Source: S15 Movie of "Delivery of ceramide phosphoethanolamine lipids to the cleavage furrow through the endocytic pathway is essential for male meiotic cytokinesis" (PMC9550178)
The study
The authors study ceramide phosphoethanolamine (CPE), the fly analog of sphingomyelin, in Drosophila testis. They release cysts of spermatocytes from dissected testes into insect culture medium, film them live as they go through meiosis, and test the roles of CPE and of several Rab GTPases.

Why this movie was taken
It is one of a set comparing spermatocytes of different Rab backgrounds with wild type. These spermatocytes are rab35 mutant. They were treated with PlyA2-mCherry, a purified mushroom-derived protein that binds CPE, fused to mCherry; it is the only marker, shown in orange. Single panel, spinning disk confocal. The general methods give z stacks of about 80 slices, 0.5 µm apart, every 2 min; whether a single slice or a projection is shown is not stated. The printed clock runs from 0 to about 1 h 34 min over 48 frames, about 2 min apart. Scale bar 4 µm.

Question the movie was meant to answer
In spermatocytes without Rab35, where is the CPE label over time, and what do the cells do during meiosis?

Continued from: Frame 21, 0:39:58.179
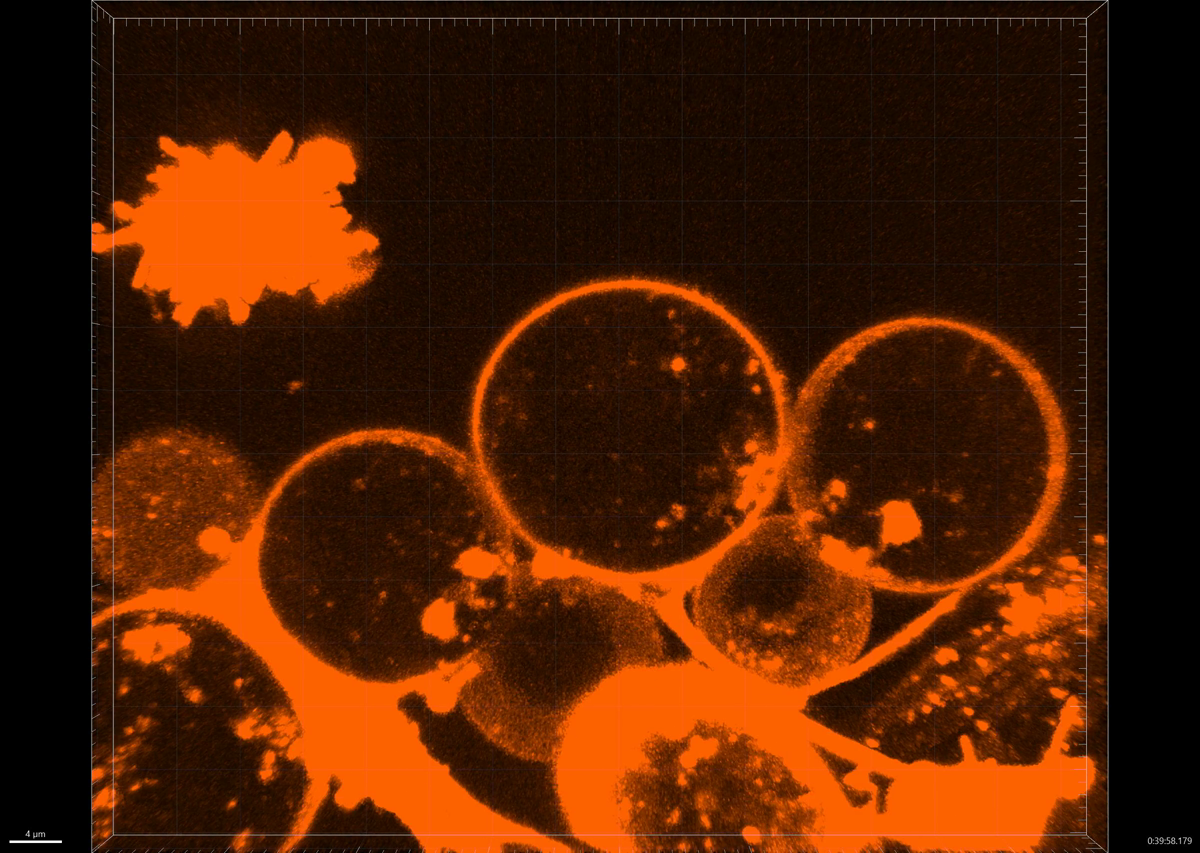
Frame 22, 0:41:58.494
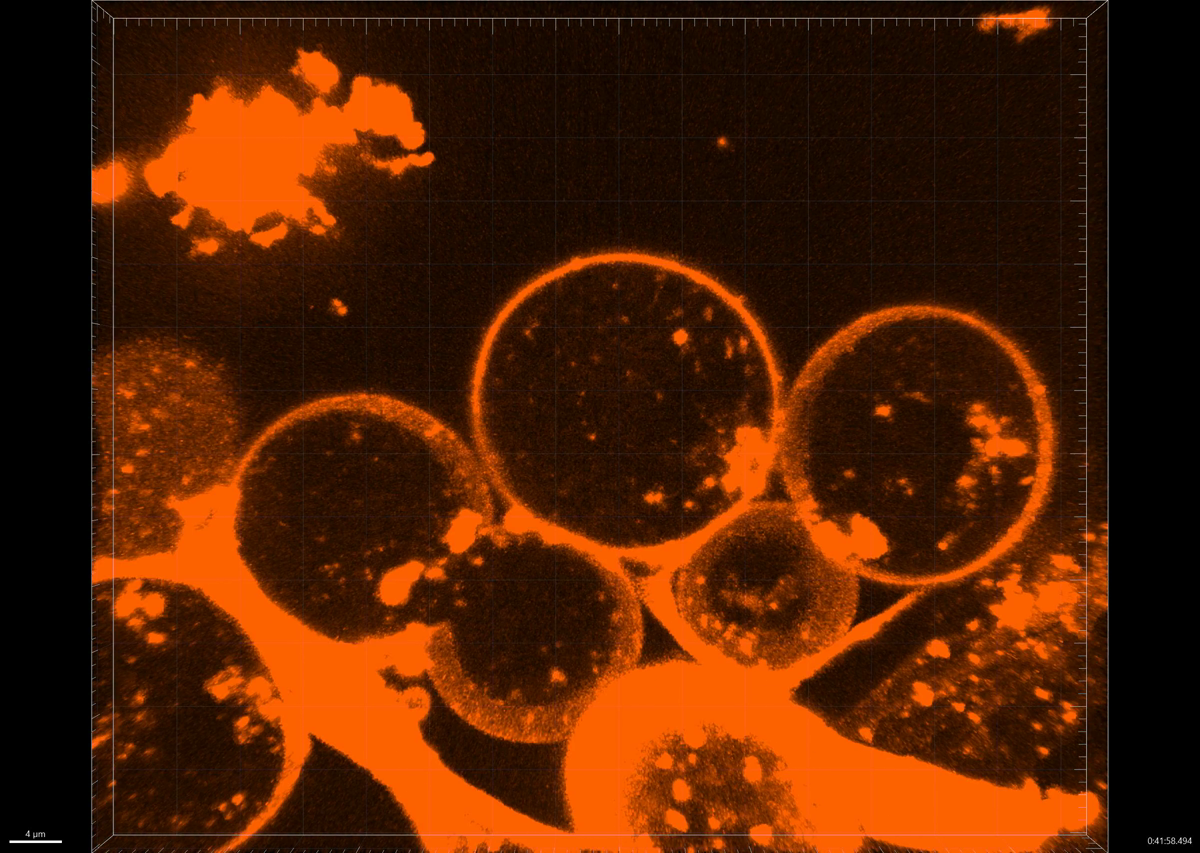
The left and right spermatocytes still hold two distinct halves, so neither has visibly collapsed like the upper cell. The left cell's pale neighbour now has a defined PlyA2 rim around a dark interior, about 16 µm across beside a roughly 19–20 µm half, which supports reading it as the other half. A slightly deeper cut through it probably explains the change. Two large CPE bodies sit at the junction about 6 µm apart, with no continuous membrane visible between them, so the halves probably still share cytoplasm. Whether this opening is stable, closing or regressing is not yet clear.

In the right cell, the compact body moves from the cytoplasm to the boundary with the smaller half, and puncta gather again near the far cortex. Endosomes may be sorting between midzone and pole, though the section could also have shifted.

The upper cell remains unfurrowed, about 23 µm in both directions, and its loose cortical CPE group becomes more compact. Its persistence makes a chance section less likely.

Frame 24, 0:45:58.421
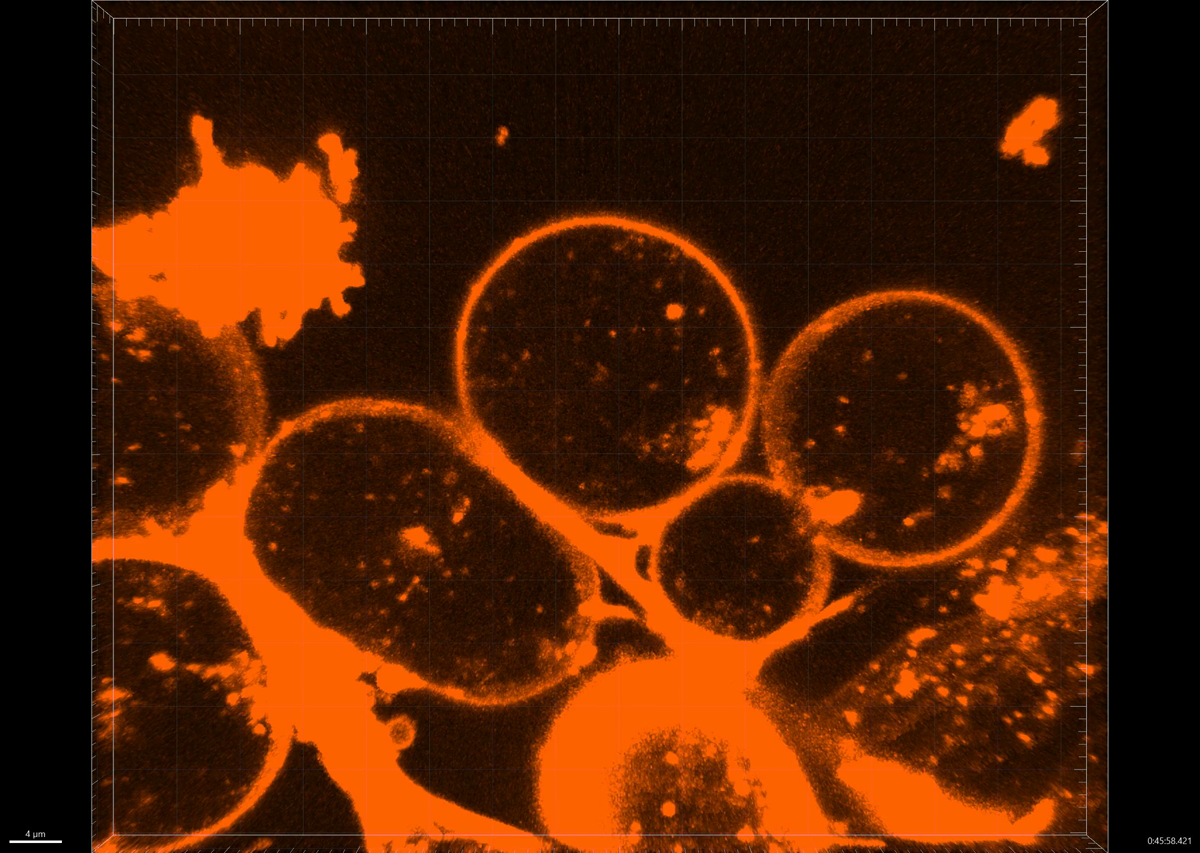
The left spermatocyte now fails cytokinesis too, making two of the three dividing cells to regress without Rab35. Its two halves stay distinct for another 2 min, with large CPE bodies on either side of a broad opening. Then, within one interval, they merge into a single smooth oval about 30 by 19–20 µm, with no notch. The section has shifted, but a cell still constricted should not show so wide a waist in any plane through both halves. Cortical tension probably pulled the furrow open once its ring or membrane attachment gave way. The CPE bodies at the junction give way to a smaller central cluster and scattered puncta, as in the upper cell, so their gathering depends on, or at least ends with, the furrow.

The right cell still holds two halves, now about 21 and 13 µm across in this plane, with a CPE body filling the gap between their rims. The upper cell stays round and unfurrowed, its cortical CPE cluster slightly looser.

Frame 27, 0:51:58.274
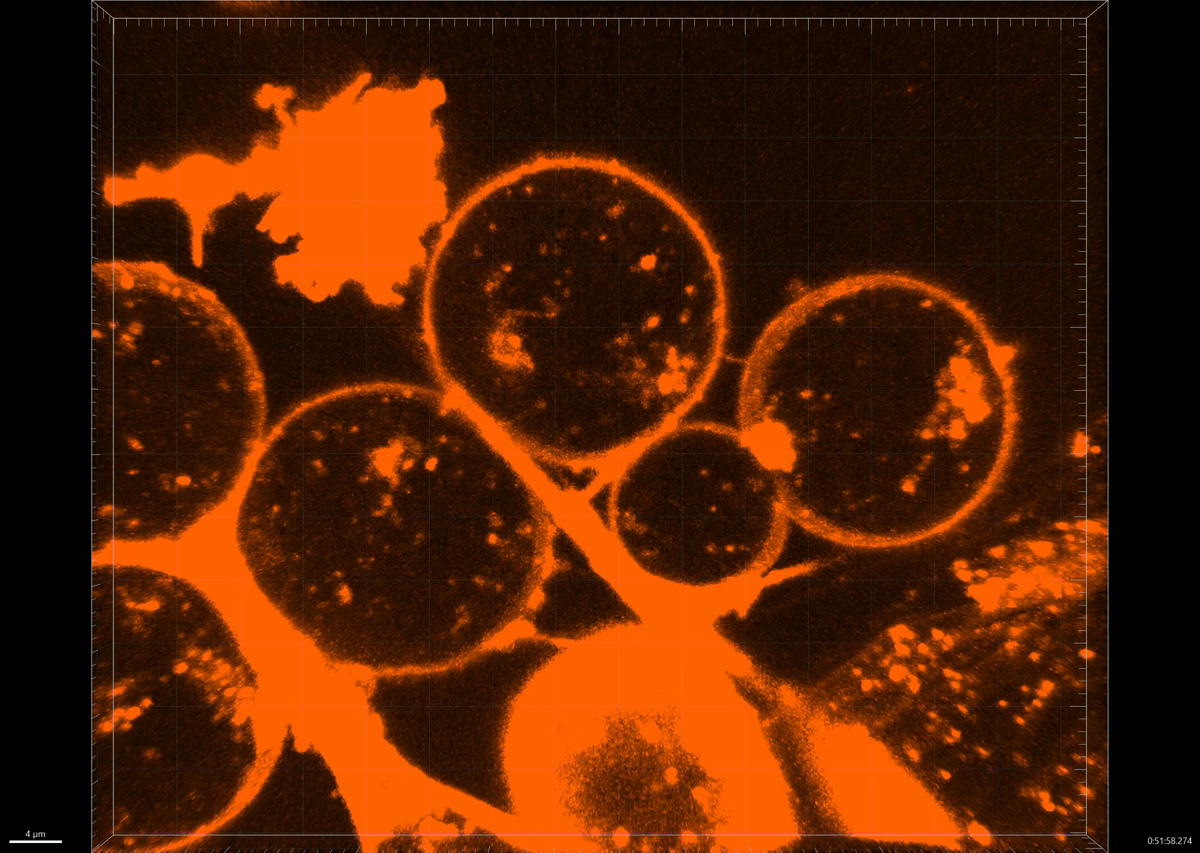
The left spermatocyte completes its regression. It rounds from about 30 × 19–20 to 24 × 22–23 µm, mostly within the first 4 min, and no furrow returns. As in the upper cell, cortical tension probably takes over once the ring no longer holds the membrane. Its central CPE cluster loosens, then regathers off-centre.

The upper cell stays round at about 23–24 µm, but its endosomes now form two groups. A haze and a thin CPE-positive strand appear opposite the persistent cortical cluster, followed by a compact second cluster. These might mark two centrosomes left in one undivided cell, though the gradual appearance also fits a structure entering the plane.

The right cell alone remains divided, with halves still near 21 and 13–14 µm. Its junctional CPE body changes from elongated to a compact mass about 4 µm across between the rims. That fits a held, narrow connection, but saturation hides whether it is open. The far-cortex CPE cluster thins and returns, so sectioning probably explains that change.

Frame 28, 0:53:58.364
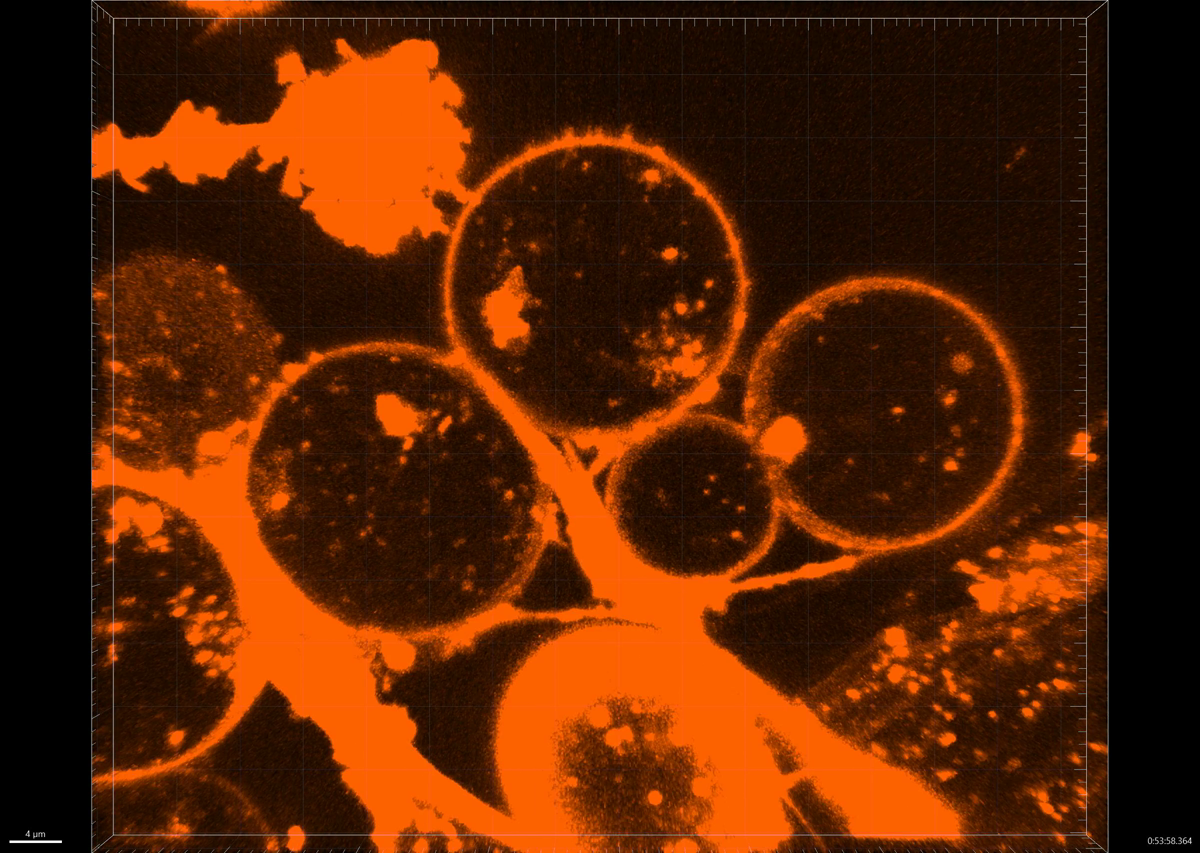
The two failed spermatocytes stay undivided, while their internal CPE remains gathered in discrete places. Both are still round, about 23 µm across, with no new furrow. In the upper cell, the cluster opposite the older cortical group becomes a dense, irregular mass roughly 6 µm long, while the older group stays loose. The left cell's off-centre cluster also becomes more compact, with a few short CPE-positive bodies beside it. Endosomes may be collecting around centrosomes left behind in cells that never separated, but no centrosome marker tests this. The adjacent cell at the left edge is now cut near its surface, so the optical section has shifted and some of this apparent growth may be sectioning.

The right cell alone remains divided, its halves still about 21 and 13 µm. Its junctional CPE body is now rounder and slightly smaller, about 3.5 µm, which fits a persistent narrow connection without showing whether it is open. The far-cortex cluster is mostly gone again, probably having left the plane.

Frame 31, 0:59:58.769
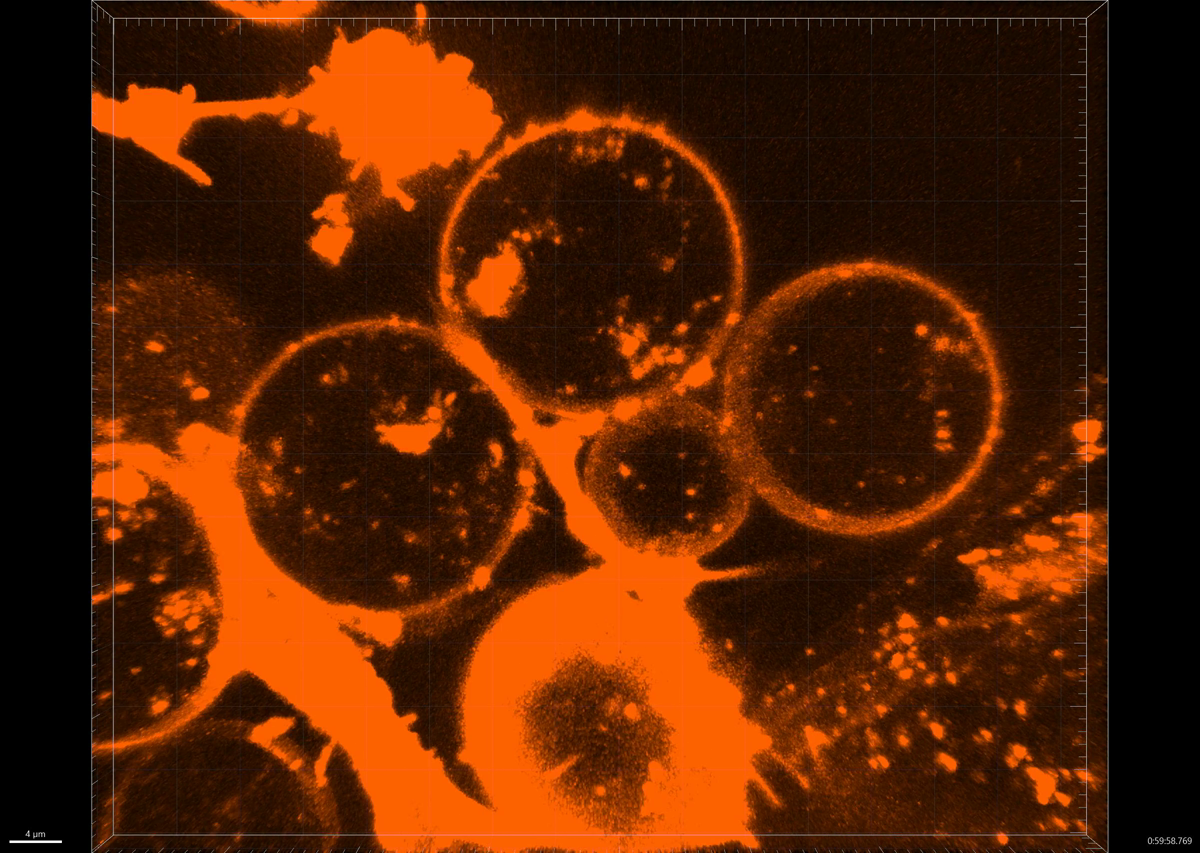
The two failed spermatocytes remain single round cells, about 22–23 µm across, with no new furrow, so cytokinesis has not restarted in the roughly 14–24 min since their furrows were lost. Their internal CPE stays organised. The upper cell keeps both groups, the dense mass gaining a short trail of puncta and the looser one spreading along the cortex. The left cell's cluster draws out into an irregular, branched body about 6 µm long. The persistence of the upper cell's two groups makes their appearance through sectioning alone less likely and favours endosomes held at lasting centres, perhaps centrosomes.

The right cell still has halves about 21 and 13 µm across, but its junctional CPE body shifts to the inner edge of the larger half within 2 min, then disappears. The facing rims blur at the same time, so the plane has probably moved off the connection. Sealing, a remaining open bridge and later regression therefore cannot be distinguished. Puncta at this cell's far cortex gather briefly, then thin again, as before.

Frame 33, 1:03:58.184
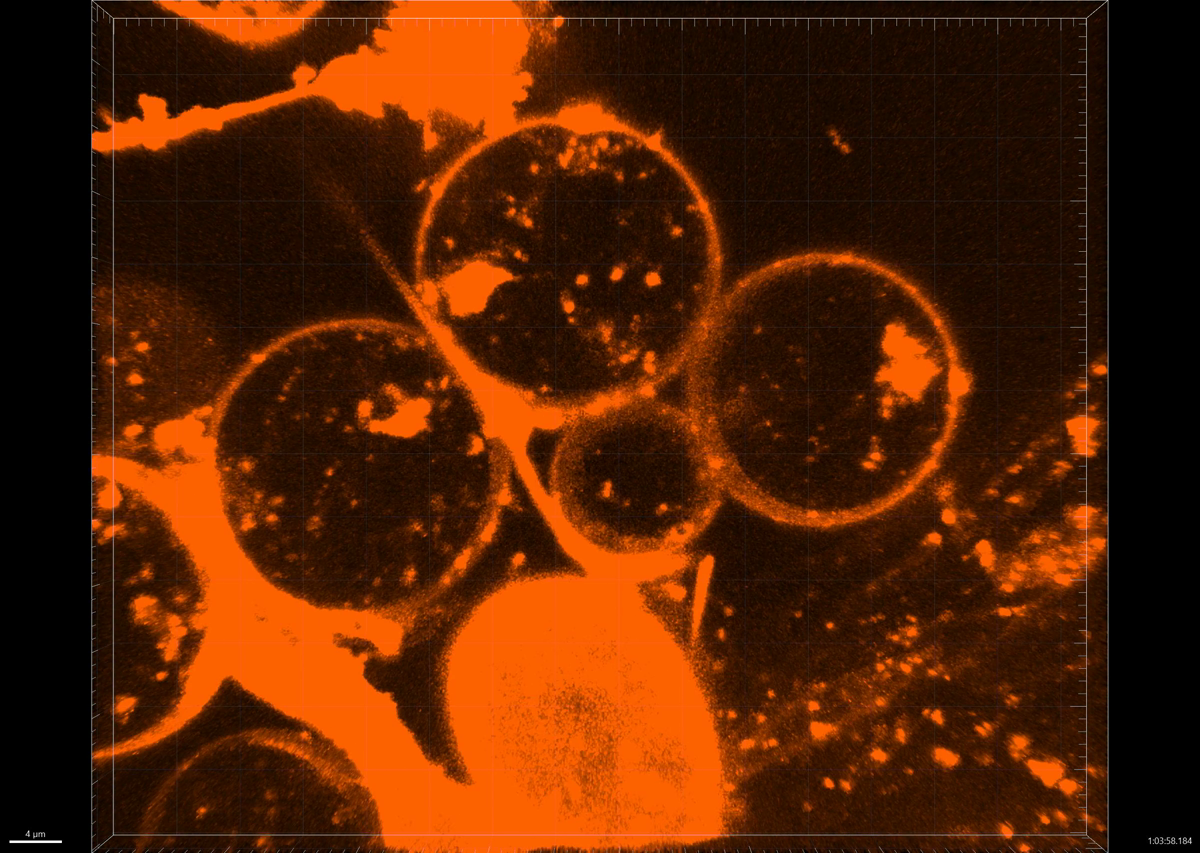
The one cell still divided shows its polar CPE pool again, now as a dense cluster that returns within 2 min and persists at about 4 × 7 µm. Clusters have come and gone at this same far cortex of the larger half since 0:34, so this is probably a standing store re-entering the plane rather than a new gathering. Because it was there while the cell was divided, such gathering is not a consequence of furrow collapse. Its position, opposite the division plane, fits endosomes held near a polar centrosome and argues against a furrow remnant, though neither centrosomes nor microtubules are labelled. The right cell's halves remain about 21 and 13 µm across, but their connection still cannot be judged.

The two failed cells stay round, about 22–23 µm across, without a new furrow. In the upper cell the dense mass holds its place, but the older cortical group breaks up into scattered puncta. A different punctate group now lies under another stretch of cortex, roughly a third of the way round the cell, where heavily labelled outside material is touching. The two earlier groups were therefore not both fixed centres; local uptake beside that material, or rotation of the cell, could explain the change. The left cell's cluster becomes hooked.

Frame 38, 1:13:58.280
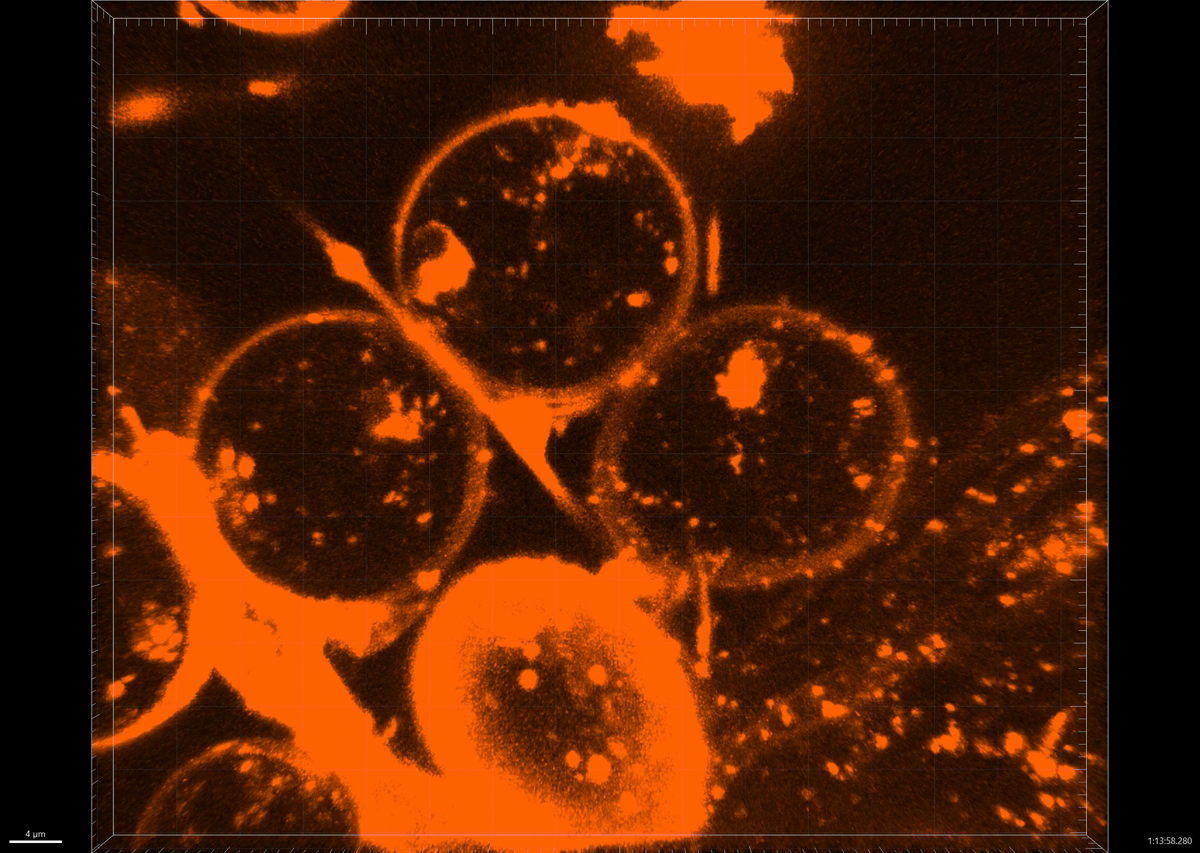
The right spermatocyte now fails as well, so all three cells seen furrowing here without Rab35 have ended undivided. It still has two halves for about 2 min, then within the next 2 min they become one open body about 27 µm long, about 16 µm wide at its waist, with a single shallow notch that still carries a CPE body. The notch is gone 2 min later, and the cell rounds over the following 4 min to about 24 × 22 µm. The upper cell reopened in the same way, losing one notch before the other. The smaller half was cut near its surface just before, but this progressive rounding supports true regression. Because the halves merged, their connection was probably still open. It gave way about 44 min after furrowing began, suggesting a failure to stabilise the late furrow or bridge rather than to constrict.

Its far-cortex CPE cluster loosens and scatters, then a compact mass about 5 µm long appears nearer the middle; relocation and a new section are both possible. In the left cell, puncta build up at the cortex opposite its persistent cluster, giving two groups. That could mark two retained centrosomes, though they remain unmarked. In the upper cell, the newer punctate group stays under the cortex touched by outside material.

